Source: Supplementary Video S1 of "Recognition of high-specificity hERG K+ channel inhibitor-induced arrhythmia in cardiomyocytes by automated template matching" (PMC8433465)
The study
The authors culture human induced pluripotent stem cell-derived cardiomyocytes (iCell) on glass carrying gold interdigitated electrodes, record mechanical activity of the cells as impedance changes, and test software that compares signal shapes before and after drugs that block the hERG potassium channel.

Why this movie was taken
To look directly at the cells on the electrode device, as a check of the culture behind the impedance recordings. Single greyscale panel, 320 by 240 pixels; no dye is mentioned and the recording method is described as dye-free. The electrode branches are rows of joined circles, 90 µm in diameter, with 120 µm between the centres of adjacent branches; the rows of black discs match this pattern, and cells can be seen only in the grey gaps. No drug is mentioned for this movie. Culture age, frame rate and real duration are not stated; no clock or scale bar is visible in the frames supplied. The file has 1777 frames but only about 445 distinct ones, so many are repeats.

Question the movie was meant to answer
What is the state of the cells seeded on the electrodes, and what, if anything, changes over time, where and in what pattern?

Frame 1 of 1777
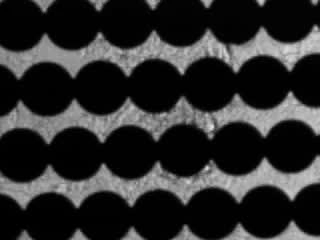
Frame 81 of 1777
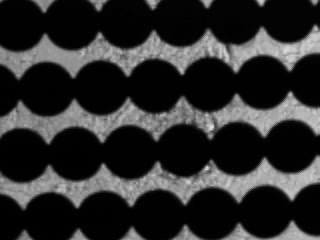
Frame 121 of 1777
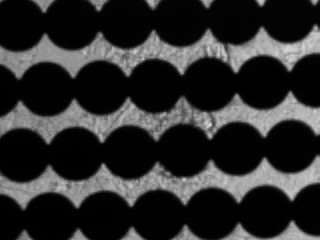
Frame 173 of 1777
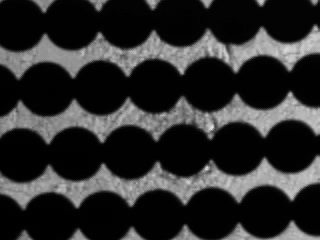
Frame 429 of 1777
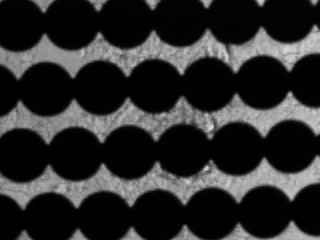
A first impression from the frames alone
Spontaneous rhythm slows by about 5% without visible jitter or missed beats. Seen: the kymograph shows 22 similar beats. Onsets noted near frames 40 and 826 span ten cycles, or about 79 frames each. Those near 826 and 1389 span seven cycles, or about 80 to 81 each, and those near 1389 and 1720 span four, or about 82 to 83 each. The drift is gradual, and single intervals scatter by no more than about one distinct image (about four frames). Inference: one stable pacemaker is slowing through cooling, medium change, light exposure or settling after handling. In an impedance assay that compares signals before and after a drug, an untreated rate drift of this size matters because repolarisation and waveform shape depend on rate. Uneven capture or dropped frames before encoding could mimic the trend.

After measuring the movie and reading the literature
Beating heart-cell sheet slows about six percent
In one short movie of untreated human heart cells beating on electrodes, 22 successive beats come to lie about 6% further apart, but the movie cannot tell whether the cells slowed or the camera's timing changed.

The tests that would settle the cause cannot be run: there are no timestamps, frame rate, temperature log, second movie or vehicle well. What follows concerns one clip of one culture.

The sheet contracts 22 times without a missed or extra beat, and its intervals lengthen by 6.0% (bootstrap 4.3-7.6%), in 5 of 5 separate regions. Perfectly regular simulated beats under the same sampling never exceeded 0.84%. The first reader's observation holds, slightly understated. Two qualifications: only 10 of 20 successive steps are rises, so the drift is noisy, and scatter of about one frame is up to what sampling alone can produce, so 'no jitter' is only a limit of about 1%. Regions keep constant small onset lags, consistent with one shared rhythm; a single pacemaker is not shown.

The cause is untested. Across the whole field, contraction (+6.7%), rest (+5.9%) and cycle (+6.0%) lengthen alike. Cooling could do that: in published hiPSC-CM data, rate falls with temperature while the cycle-normalised waveform hardly changes (PMC10098744). A camera whose frame interval lengthens would do it too, and this file's frame repetition is irregular or blended. Ordinary rate adaptation, expected to lengthen contraction 2-3% (inference), fits less well, but I cannot exclude it: two weak-signal regions give +2.1% and +13.0%, and held sampling biases the width measure. Cardiomyocyte rhythms also wander with long memory (PMC6403385): against 1/f noise the trend is marginal (p = 0.03) and against a random walk unremarkable (p = 0.51).

My commitment: real slowing from cooling or settling 45%, time-base change 30%, undirected wander 25%. If playback is real time at 30 frames/s, which is not stated, the period would be 2.6-2.75 s against 1.563 s in the impedance data, as in a cooler dish.

The paper uses the video only for seeding and viability. None of its six figures plots this movie or an interval trend; supplementary figure images could not be opened. The suggested consequence for the assay is weak: impedance was recorded in a 37 C incubator, drugs were added once beating was stable, and templates are length-matched to each beat, which should absorb a proportional stretch. This is a sound measurement of an ordinary phenomenon, with no new biology claimed.

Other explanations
(a) Time-base artefact (capture interval lengthening, or dropped frames becoming fewer): about 30%. For: equal scaling of contraction, rest and cycle; repetition irregular or blended during beats. Against: nothing direct. Electrode drift is no second clock, since its speed varies between 1.04 and 0.62 px/1000 frames. No looping found.
(b) Undirected slow wander of the rhythm: about 25%. For: hiPSC-CM intervals have alpha near 1 (PMC6403385); two-sided p for this trend is 0.03 under 1/f noise, 0.21 for exponent 1.5, 0.51 for a random walk. Against: p below 0.001 for white or weakly correlated noise.
(c) Pacemaker slowing with ordinary rate adaptation (contraction +2-3% by square- or cube-root scaling, an inference): a mechanism within the real options, not a separate share. Under blended sampling a true +2-3% never gave the observed 6.7% in 300 runs; under held sampling it did so in 3-4% of runs. Against excluding it: the simulated waveform is simplified, the sampling is unknown, held sampling measures width with a bias of about -4 to -5 points and SD 3.7, and the left region (+2.1 +/- 3.0%) fits it.
(d) Thresholding or stage drift making the interval trend: below 2%.

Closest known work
Nearest: PMC10098744 (passages opened): hiPSC-CM beating falls 0.026-0.16 Hz/deg with cooling, normalised waveform nearly unchanged. Same: slower rate, waveform roughly scaling. Differs: temperature set and measured at plateaus; here unknown, and a drift within one clip. Left as new: only the size of an unexplained baseline drift in one clip.
PMC6403385 (passages opened): hiPSC-CM intervals with long-range correlation, sensitive to temperature, oxygen and ions. Differs: long electrode recordings.
PMC5106508 (passages opened): 37 C, 30 min baselines, vehicle controls, last 2 min averaged. Differs: no within-clip trend in what I read.
PMC9081091 (passages opened): same device type, control about 0.6 beats/s; no drift found in the passages read.

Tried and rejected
Strict four-frame repeat grid: raised scatter and contradicted upstroke values. First global-template width, +13 to +17%: replaced by per-beat templates after drift correction. Width as proof against rate adaptation: weakened, because 2 of 5 regions disagree and held sampling biases it. Relaxation tail: inconsistent, p 0.004 to 0.57. Low-change stretch at frames 1504-1522: follows a jump at 1501 like that at frame 4, probably a keyframe (inference); its interval is not an outlier. Electrode drift as a clock: too irregular.

